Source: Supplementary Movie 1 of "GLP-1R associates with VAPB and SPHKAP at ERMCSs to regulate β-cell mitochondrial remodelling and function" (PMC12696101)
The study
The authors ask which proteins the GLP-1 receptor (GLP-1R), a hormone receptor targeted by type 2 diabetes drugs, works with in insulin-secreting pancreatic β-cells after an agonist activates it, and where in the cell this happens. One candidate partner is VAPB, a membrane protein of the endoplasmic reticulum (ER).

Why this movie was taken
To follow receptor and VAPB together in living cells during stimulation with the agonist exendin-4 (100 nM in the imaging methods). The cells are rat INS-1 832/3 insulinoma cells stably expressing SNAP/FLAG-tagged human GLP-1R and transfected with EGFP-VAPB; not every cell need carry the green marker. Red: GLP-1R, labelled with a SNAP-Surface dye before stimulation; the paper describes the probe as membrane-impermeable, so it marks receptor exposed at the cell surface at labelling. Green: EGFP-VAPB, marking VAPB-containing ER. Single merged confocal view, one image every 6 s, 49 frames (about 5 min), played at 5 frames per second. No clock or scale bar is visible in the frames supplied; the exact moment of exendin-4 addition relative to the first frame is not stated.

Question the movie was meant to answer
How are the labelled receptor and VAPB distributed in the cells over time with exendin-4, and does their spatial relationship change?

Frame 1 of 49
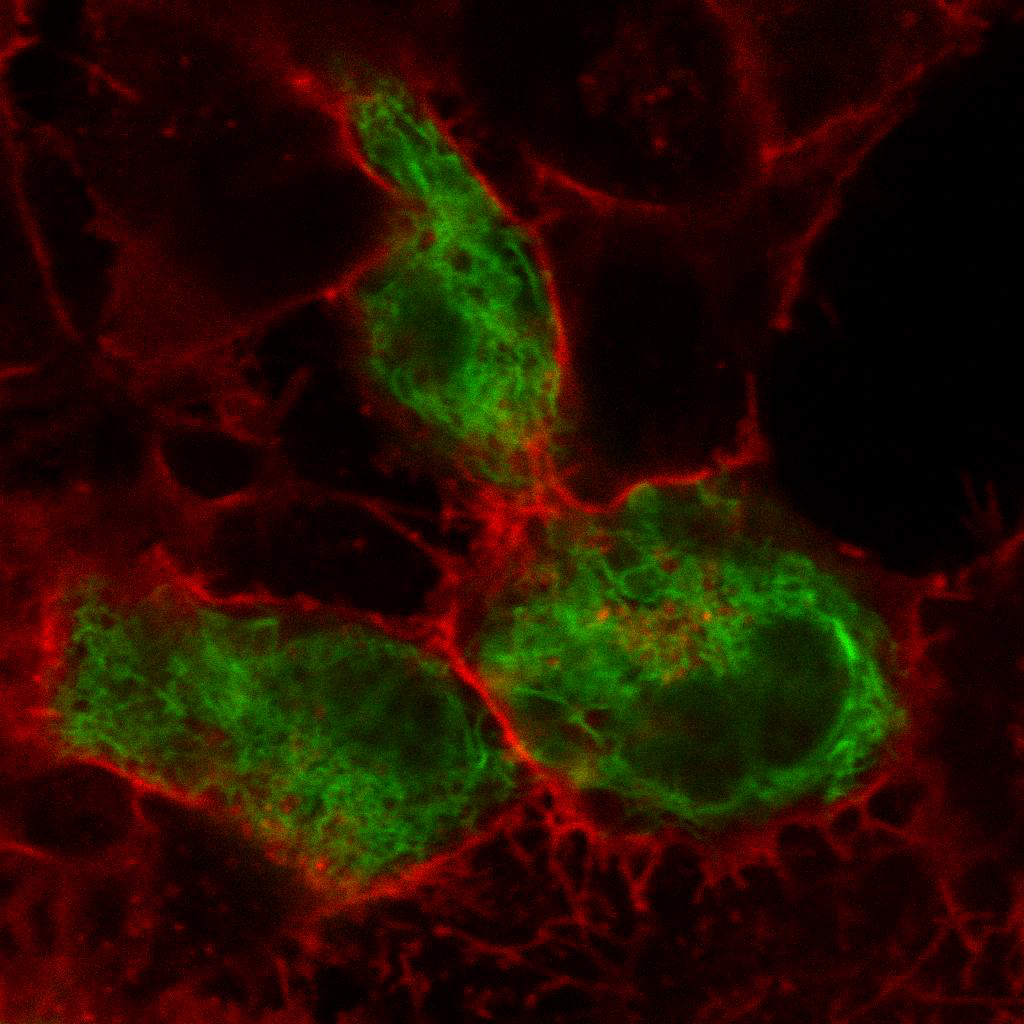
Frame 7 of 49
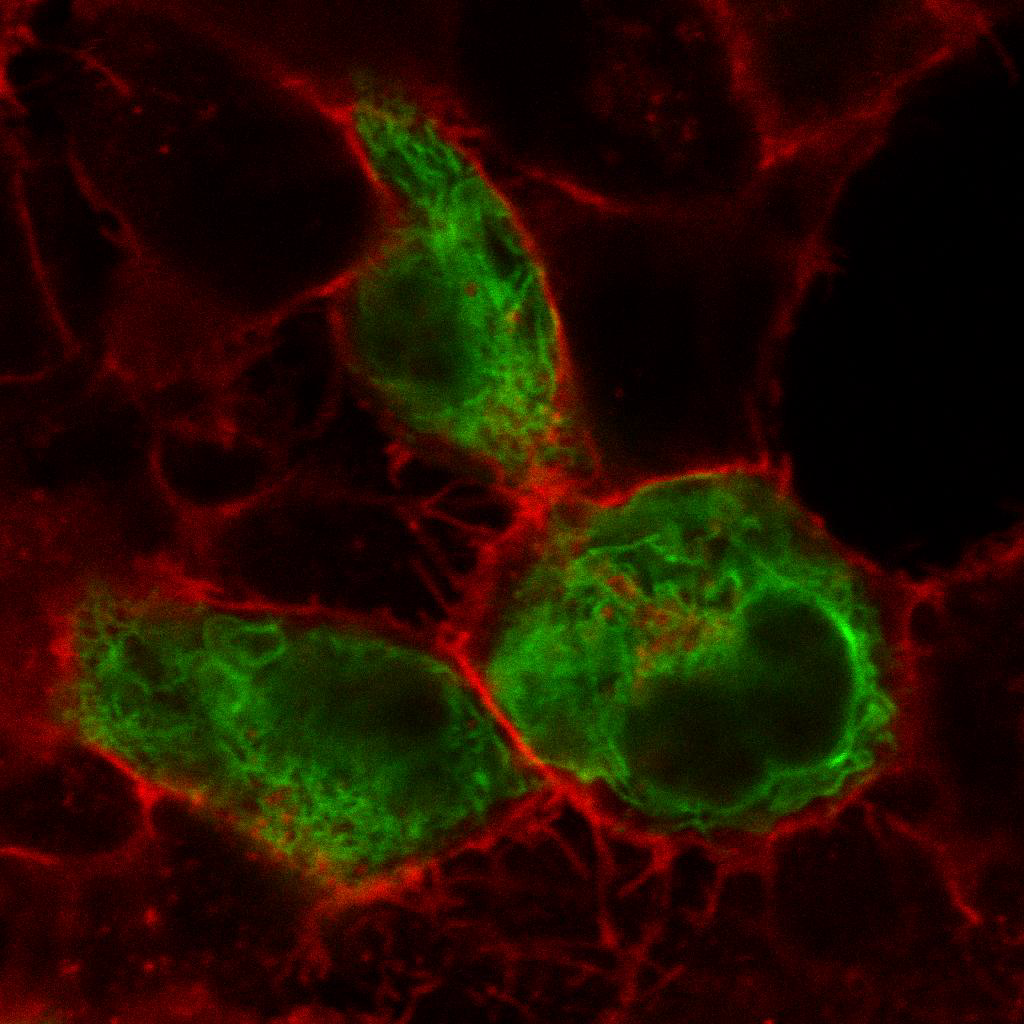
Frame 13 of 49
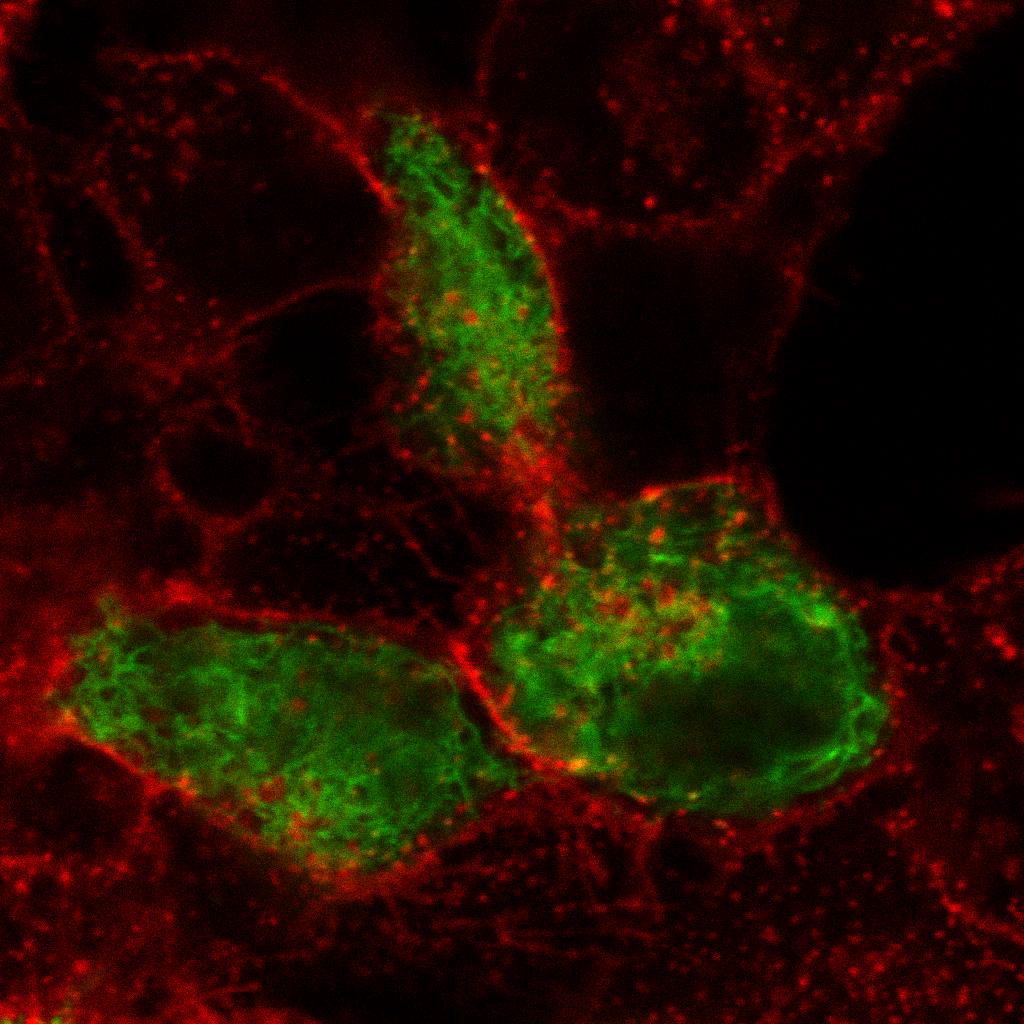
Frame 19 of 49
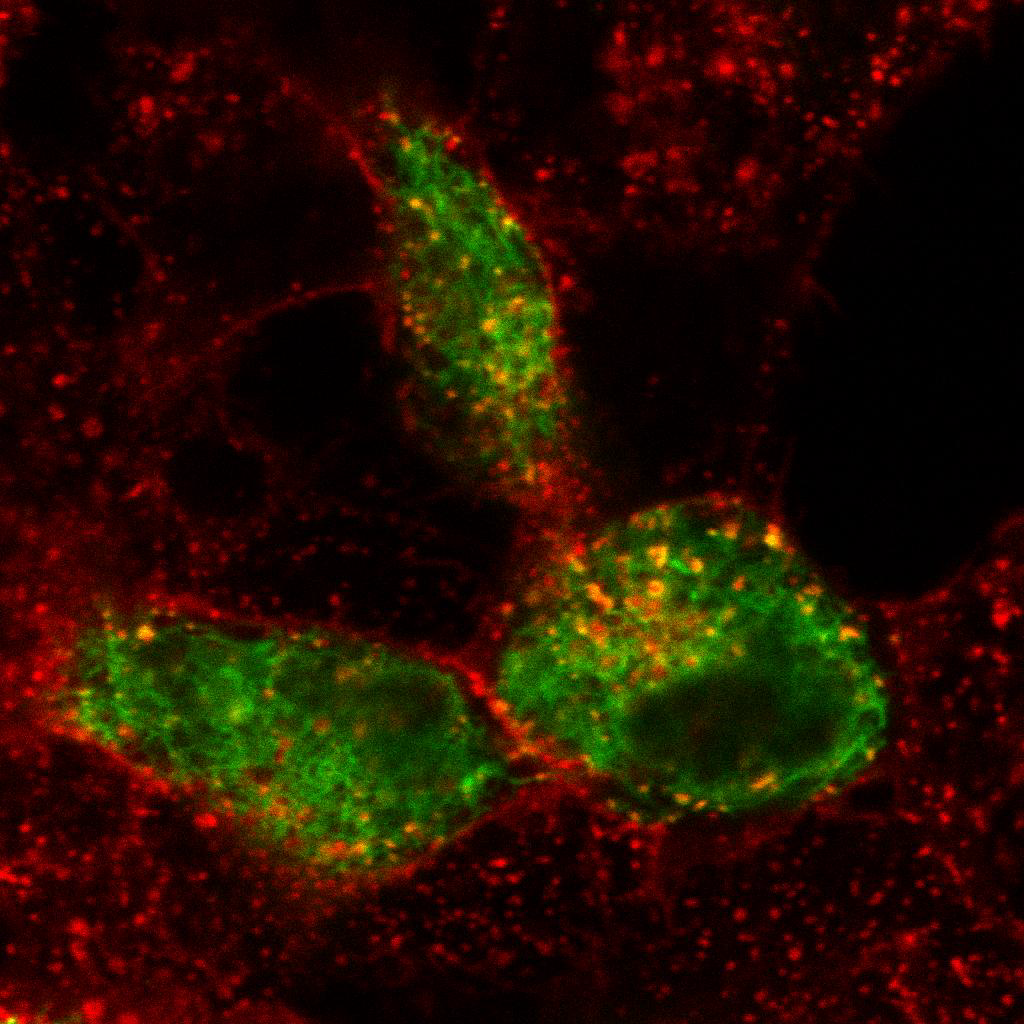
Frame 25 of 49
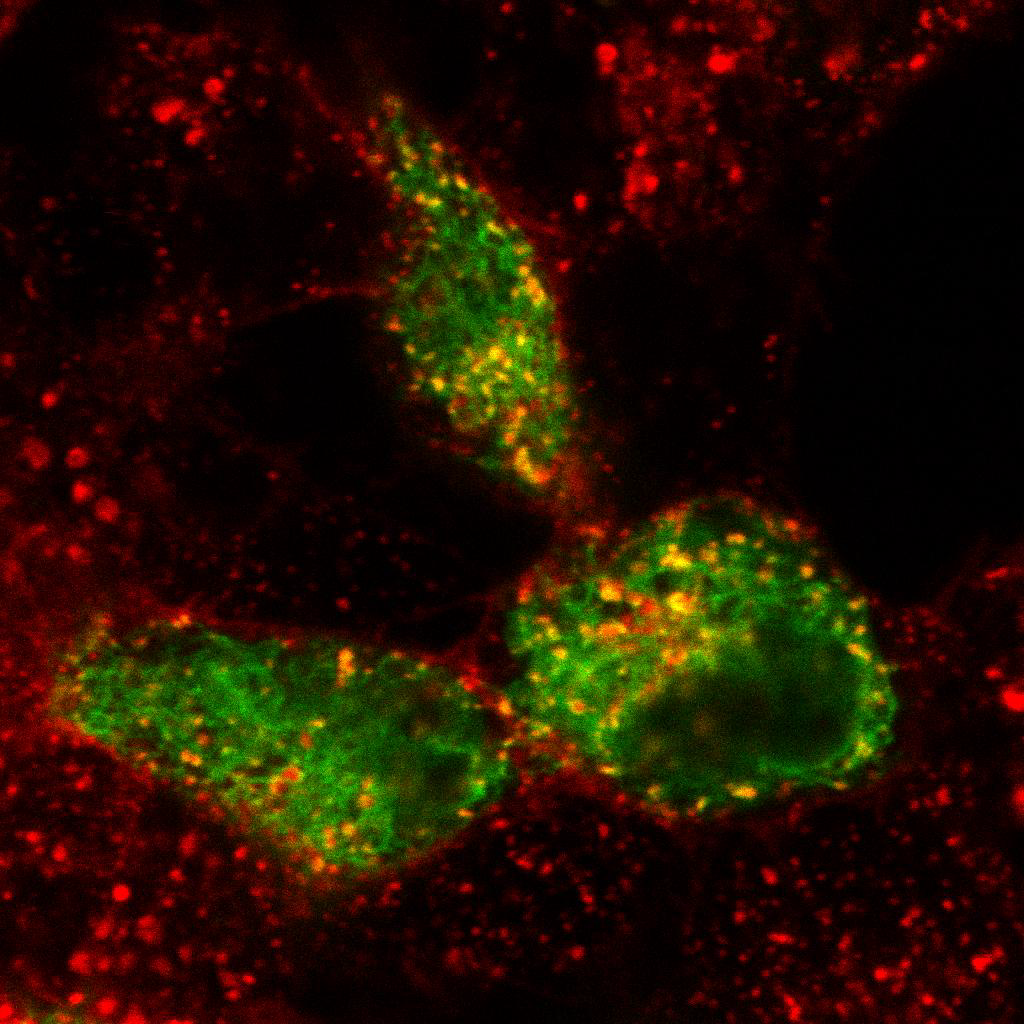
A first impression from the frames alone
VAPB overlap begins at or almost at the plasma membrane, possibly before endosomes have pinched off. Seen: the first spots with mixed signal appear at frames 11 to 13 along the upper and lower margins, while receptor outlines are still present and only becoming beaded. Established: ER–plasma membrane contacts exist, VAP proteins can take part in them, and ER can mark sites of endocytosis in other systems. Inference: VAPB-bearing ER may meet receptor clusters or coated pits at the surface and then accompany the new vesicle, so the contact could take part in uptake and not only in later sorting.

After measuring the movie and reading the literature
Receptor meets ER just inside cell edge
In one of three cells, receptor spots near the cell edge gained bright spots of the ER protein VAPB early after the drug, but spots on the membrane showed no clear rise across the three cells, so the movie cannot show contact before uptake.

The test that would decide this, whether an edge spot is still connected to the outside, cannot be run on these frames. The tests that can be run give a mixed result, and the pre-scission idea is not supported by them.

What is seen: before exendin-4 acts, receptor outlines the cells and VAPB fills the ER. From about frame 9 the outline beads, and in about frames 11-15 mixed spots appear, some near the upper and lower edges of the lower right cell. In that cell's outermost VAPB-positive strip, VAPB-rich receptor spots go from 3 of 84 before the response to 8 of 44 at frames 13-14 (p=0.008). This sustained rise occurs in 1 of 3 VAPB cells.

Does overlap begin at the membrane? Undecided as to order. A first analysis put the deep cytoplasm ahead, but with matched numbers the lead at frames 11-12 is weak, and at 13-14 the rim is the stronger zone, 8/44 against 3/159 (p=0.0003). The rim of the ER is not the membrane, however: in the arcs first measured, the green edge lies about 0.6 um inside the receptor ridge through frame 13. On the ridge, the three cells together show no rise over frames 11-14, 21/489 against 8/242 (p=0.34), while added green spots of 20 grey levels or more were mostly detected there. The band just inside has more VAPB-rich spots at 13-14 and 15-16 (p=0.011, 0.0001), though not over 11-14 as a whole (p=0.14).

Against this reading, ridge spots in the lower right cell alone rise to 5/81 (p=0.058) and then 9/81 (p=0.003). All five at 13-14 fall in the arc facing the neighbouring VAPB cell and the upper left tangle, where membrane and ER are closely packed and the cell also changes shape or plane.

The likeliest account, inferred, is early vesicle-ER contact soon after uptake, at about 70%. Contact with a pit before scission stays possible at about 10%, for 1 cell.

The source paper reports the overlap, prints this movie as Supplementary Fig. 1f, and shows that K44A dynamin abrogates the binding rise (n=1); Fig. 3 shows the later endosome contacts. ER contact before scission is known for EGFR, and VAP proteins link ER to yeast pits. What is added here is only a spatial onset count in three cells.

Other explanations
(1) VAPB-ER touches pits before scission: about 12%. For: ridge spots in the contact/tangle arc of LR, 5/34 and 5/31 against 1/39 (p=0.07, 0.056), and beads next to ER at the lower left contact. Against: no rise at ridge spots in the other two cells; the paper's dynamin result. (2) Plane or shape change, or sloping membrane, lays membrane and cortical ER over each other: about 15% as main cause of the rim signal. For: nuclear profile changes; the green edge nears the ridge from 14 to 4 px, frames 11-17. Against: enrichment is local to spots compared with shifted positions. (3) Chance overlap in dense ER: about 2%; shifted controls stay near zero or negative. (4) Bleed or compression mixing: about 1%; nearly none in VAPB-negative areas.

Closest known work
Nearest, opened: PMC12696101 (source): same receptor, VAPB and movie; overlap after uptake and dynamin dependence. Left as new: only a spatial onset count in three cells. Opened: PMC11180189: HeLa, high EGF or HGF; ER-plasma membrane-mitochondria contacts before the invagination, RTN3-dependent; not VAPB or a GPCR. Opened: PMC8833162: yeast cortical ER linked to endocytic pits by Scs2/22 (VAP), Osh2/3, Myo3/5, citing Encinar del Dedo 2017; same protein family, no receptor. Opened: PMC12925633: Aspergillus VapA/Scs2 keeps AP-2 apical endocytosis polarised; genetic, no receptor-VAP overlap in the passages read. Search result only: PMC5318655, ER-endosome contacts and EGFR.

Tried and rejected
'Deep overlap comes first': dropped, not upheld by matched numbers or a fixed cut-off. Ridge test without arcs 130-275 degrees: replaced by all arcs and three cells. Single-spot tracking: not run, since nearest neighbours are 7 px in the next frame and 10 px five frames later, so links would be ambiguous. Nuclear area as a focus measure: too jumpy. Ridge counts after frame 17: outline fades, not used.

